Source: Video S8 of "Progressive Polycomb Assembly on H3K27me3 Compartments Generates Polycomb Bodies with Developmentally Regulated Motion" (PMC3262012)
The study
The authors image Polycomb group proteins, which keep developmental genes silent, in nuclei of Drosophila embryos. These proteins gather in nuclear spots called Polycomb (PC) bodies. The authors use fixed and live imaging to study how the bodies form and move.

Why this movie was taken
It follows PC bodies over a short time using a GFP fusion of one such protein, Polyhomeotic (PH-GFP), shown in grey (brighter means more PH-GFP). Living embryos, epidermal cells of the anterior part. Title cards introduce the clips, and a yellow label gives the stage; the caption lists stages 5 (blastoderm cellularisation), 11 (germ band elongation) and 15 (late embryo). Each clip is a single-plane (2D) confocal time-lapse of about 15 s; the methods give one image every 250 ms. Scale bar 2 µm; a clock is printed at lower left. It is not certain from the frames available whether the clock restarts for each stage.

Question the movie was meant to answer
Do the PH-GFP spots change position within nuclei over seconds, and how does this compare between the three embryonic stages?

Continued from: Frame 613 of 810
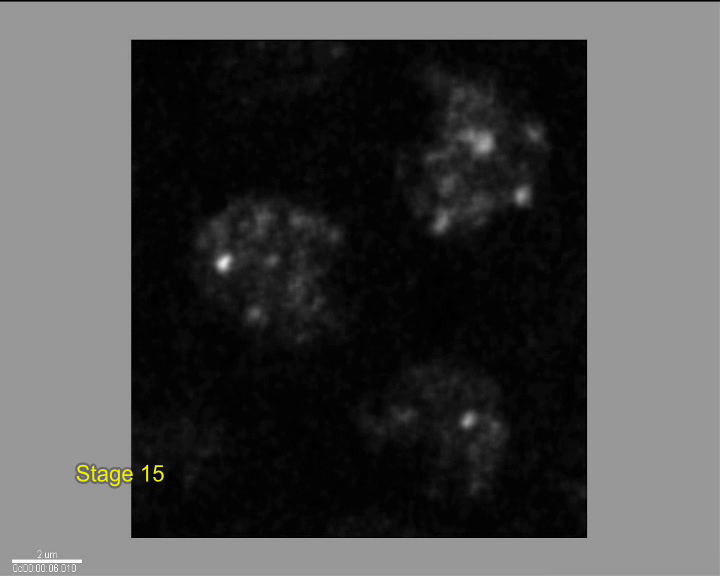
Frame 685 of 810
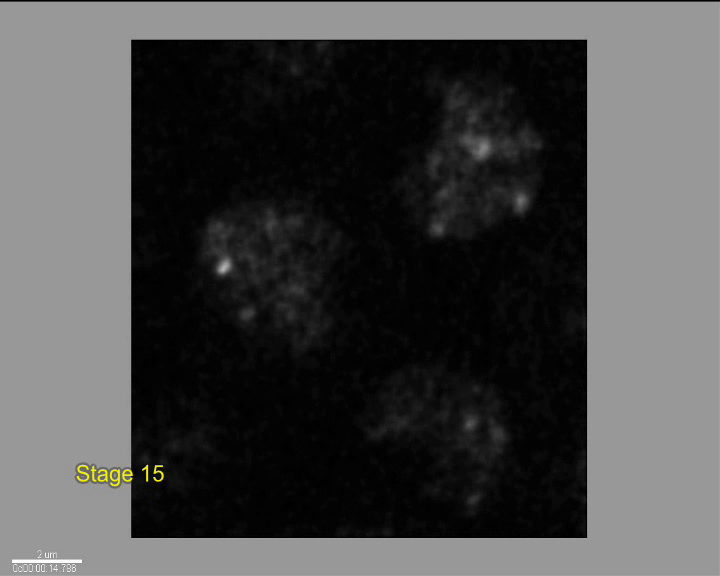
PC bodies in these stage 15 nuclei stay tightly held to the end of the recording at 14.8 s, so the restraint on their PH-bound chromatin persists rather than being a brief pause. The three trackable bodies at the edge of the upper right nucleus each shift only about 0.1–0.2 µm, and the spacings between them fluctuate by only about 0.05–0.1 µm without a trend, which points mainly to nuclear drift and measurement error. The main bodies of the left and lower nuclei move about 0.1 µm. The left partner is the loosest, moving about 0.2 µm and narrowing the gap to roughly 1.5 µm, so slight flexing remains.

The deep upper right body again shows two foci about 0.5–0.6 µm apart in many images, most clearly around 9.0 and 11.5 s, which supports blurring rather than fusion earlier. The left partner is nearly lost around 12 and 14 s and returns faintly by 14.8 s, so slight movement in depth is likely. Late dimming of the lower nucleus's body could be the same, or bleaching.

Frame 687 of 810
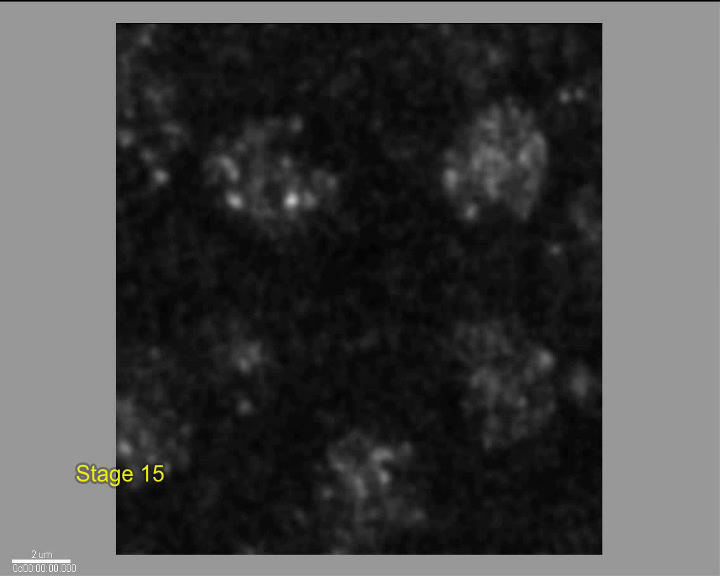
The PC bodies have not moved here: the clock returns to zero and the nuclei are new, so a second stage 15 recording begins. PH-bound chromatin is again gathered into discrete foci, but unevenly between cells. The upper left nucleus holds two bright bodies about 2 µm apart, one with a weaker focus roughly 0.65 µm away, plus several dimmer foci. The upper right nucleus has mostly grainy PH-GFP with one modest body at its edge. Focal depth probably explains much of this difference, though differentiating cells could also vary in Polycomb organisation. This tempers my earlier statement that stage 15 bodies stand out most clearly.

The lower central nucleus carries a hooked cluster of foci, possibly neighbouring Polycomb-bound regions or a bent chromatin domain; one time point cannot tell.

The upper left pair shares a nucleus, so its spacing will test whether the tight restraint of the first stage 15 field recurs.

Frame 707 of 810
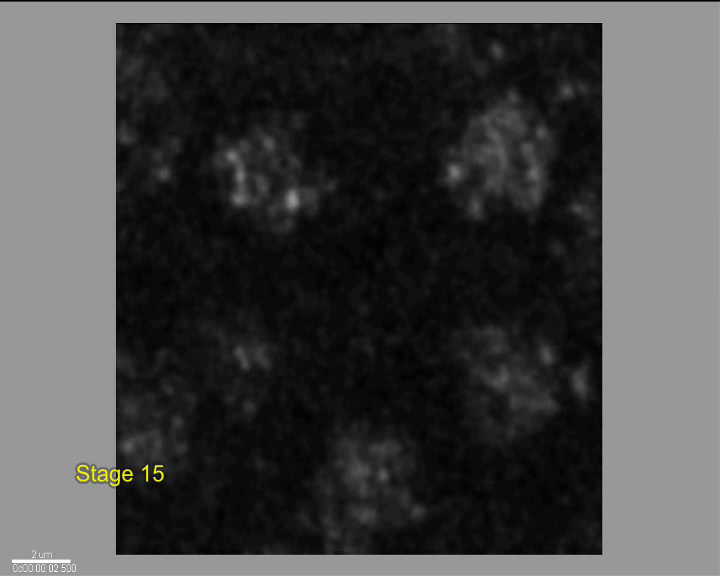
PH-bound chromatin in the upper left nucleus is again held tightly, so the restraint seen in the first stage 15 field recurs here, at least over 2.5 s. Its brightest body stays within about 0.15 µm, alternating between round and slightly elongated. Its partner dims slightly at about 0.3–0.7 s and recovers by 1 s, but never leaves the plane, and the two stay about 1.9 µm apart, changing by less than 0.1 µm. That is close to the limit of what can be measured in this dim signal, so little chromatin flexing remains.

A focus at the near edge of the upper right nucleus brightens and dims repeatedly while staying within about 0.2 µm, which fits small depth movements or detection noise better than PRC1 turnover.

The hooked cluster in the lower central nucleus loses its shape within 0.25 s and becomes grainy signal with weak spots, so it was probably a chance alignment of weak foci, or noise, rather than one bent chromatin domain.

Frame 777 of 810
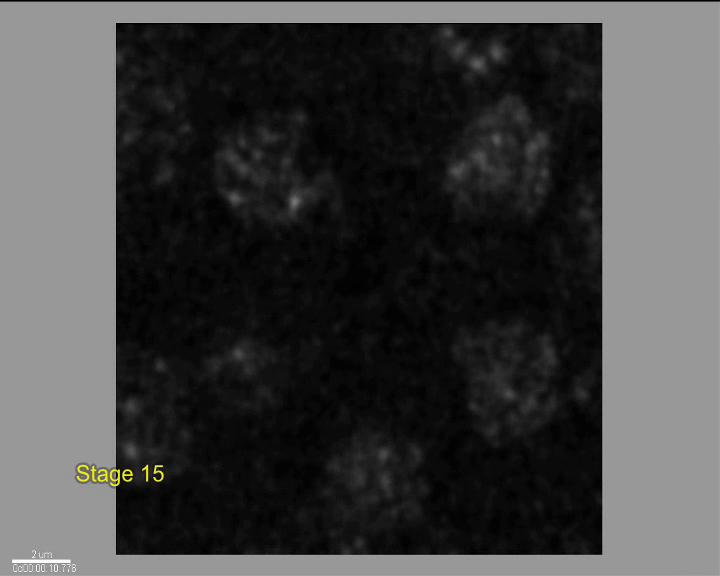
The PH-bound chromatin of the upper left nucleus stays restrained through 10.8 s, so the tight hold seen earlier was not just a 2.5 s pause. Its brightest body remains within about 0.15 µm, alternating between round and slightly elongated, well below the 0.8–1 µm excursions at stage 5. Its partner stays visible to about 7 s, sinks briefly near 8 s and is dimmer afterwards, yet the two hold a spacing of 1.9–2.0 µm throughout. Because they share a nucleus, this spacing is free of drift and shows very little relative motion.

The edge focus of the upper right nucleus peaks at about 5 s, then sinks almost into the grainy pool while holding its place. In contrast, several foci sharpen in the nucleus above it between 9.3 and 10.8 s. Bleaching could explain the general dimming but not this gain; PH-bound chromatin there probably moved into the focal plane, possibly as its nucleus tilted or shifted in depth. The dim signal leaves only one nucleus with reliably trackable bodies, so this field supports, rather than independently proves, stronger confinement at stage 15.

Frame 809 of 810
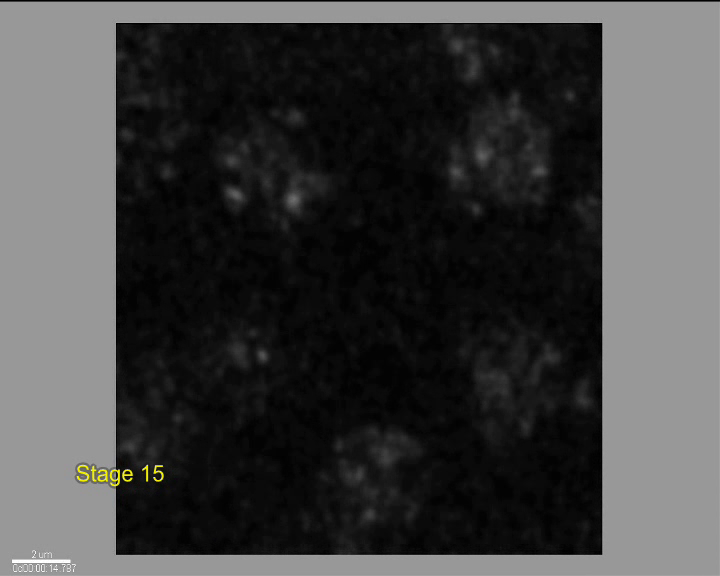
PH-bound chromatin in the upper left nucleus stays restrained to the end of the recording at 14.8 s. The partner is clear through much of this interval, especially at 12.8–13.3 s. Both bodies shift by only about 0.1–0.15 µm and remain 1.9–2.1 µm apart, with no approach towards fusion.

The foci that had sharpened in the nucleus above the upper right one blur again within about 2 s, as expected if they passed through the focal plane. An interior focus of the upper right nucleus stands out only at 14.8 s, too briefly to interpret.

Across the clips, the typical displacement of a body falls from about 0.12 µm per quarter second and 0.25 µm per 2 s at stage 5, to 0.08 and 0.14 µm at stage 11, and 0.05 and 0.08 µm at stage 15, where the shortest steps approach the measurement limit. The spacing between bodies in one nucleus, which shared drift cannot alter, fluctuates less too: by about 0.2 µm at stage 5, 0.1–0.2 µm at stage 11 and 0.05–0.1 µm at stage 15. Differentiating nuclei therefore seem to hold silenced loci more tightly, probably through compaction or steadier attachments, limiting chance encounters over seconds. Few nuclei were tracked, and only in 2D.

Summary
Polyhomeotic (PH) helps PRC1 bind and silence developmental genes. PC bodies are patches of PH-rich chromatin within a dilute nuclear pool, so their motion should reflect chromatin jiggling on its tethers. The clock restarts for every clip, with two clips of 0–14.8 s per stage.

At stage 5, nuclei show few bright bodies against a grainy pool. Bodies typically move about 0.12 µm in a quarter second and 0.25 µm in 2 s. One moves about 1 µm relative to a body in the same nucleus, and another swings 0.6 µm in 2 s in a nearly still nucleus. Whole nuclei also drift by up to about 1 µm, which accounts for much of the largest shifts. At stage 11 the typical displacements are 0.08 and 0.14 µm, and at stage 15 about 0.05 and 0.08 µm. Bodies fade and return within seconds at all stages, probably by leaving the focal plane. No lasting fusion is visible. Compaction or steadier chromosome attachments probably tighten the restraint with age. Other work finds that PRC1 proteins stay bound to the foci for longer as embryos develop (PMC13338358), which would fit.

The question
Largely answered for these nuclei. PH-GFP bodies do change position over seconds, and they move less with age. The best evidence is the spacing between bodies sharing a nucleus, which drift cannot change: it fluctuates by about 0.2 µm at stage 5 (frames 61–185, 187–309), 0.1–0.2 µm at stage 11 (311–435, 437–559) and 0.05–0.1 µm at stage 15 (561–685, 687–809), where it nears the measurement limit. Much of the remaining shift at stages 11 and 15 is shared with the nucleus. Individual bodies overlap between stages 5 and 11. Few nuclei, one plane, dim signal and possible nuclear tilt limit the precision. The cause of the restraint is not shown.

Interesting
1. Some bodies resolve into two foci about 0.5–0.65 µm apart, at stage 5 (14.3–14.8 s) and stage 15 (many images). They could be neighbouring loci, loosely paired homologues, or the mobile substructures that super-resolution work finds within large PH foci (PMC13338358). I am moderately sure of the doublets, unsure of their identity. Tagging single Polycomb targets, with different tags on each homologue, would test this.

2. One stage 11 body moves about 0.3 µm between 13.5 and 14.0 s, while its nucleus moves about 0.1 µm. A tether may have released, or the nucleus may have tilted. A faster shift at stage 5 (0.6 µm in 1.5 s) turned out to be about half nuclear drift, so confidence is low. Fast 3D imaging with a lamin marker, with and without ATP depletion, could separate these.

3. Nuclear sections shrink with age, from about 22–28 µm² at stage 5 to 14–26 µm² at stage 11 and 8–11 µm² at stage 15. Crowding might therefore add to confinement. Confidence is moderate for the size change, because a section need not pass through the widest part, and low for the cause. Measuring volumes in 3D and swelling nuclei osmotically while tracking bodies would test it.

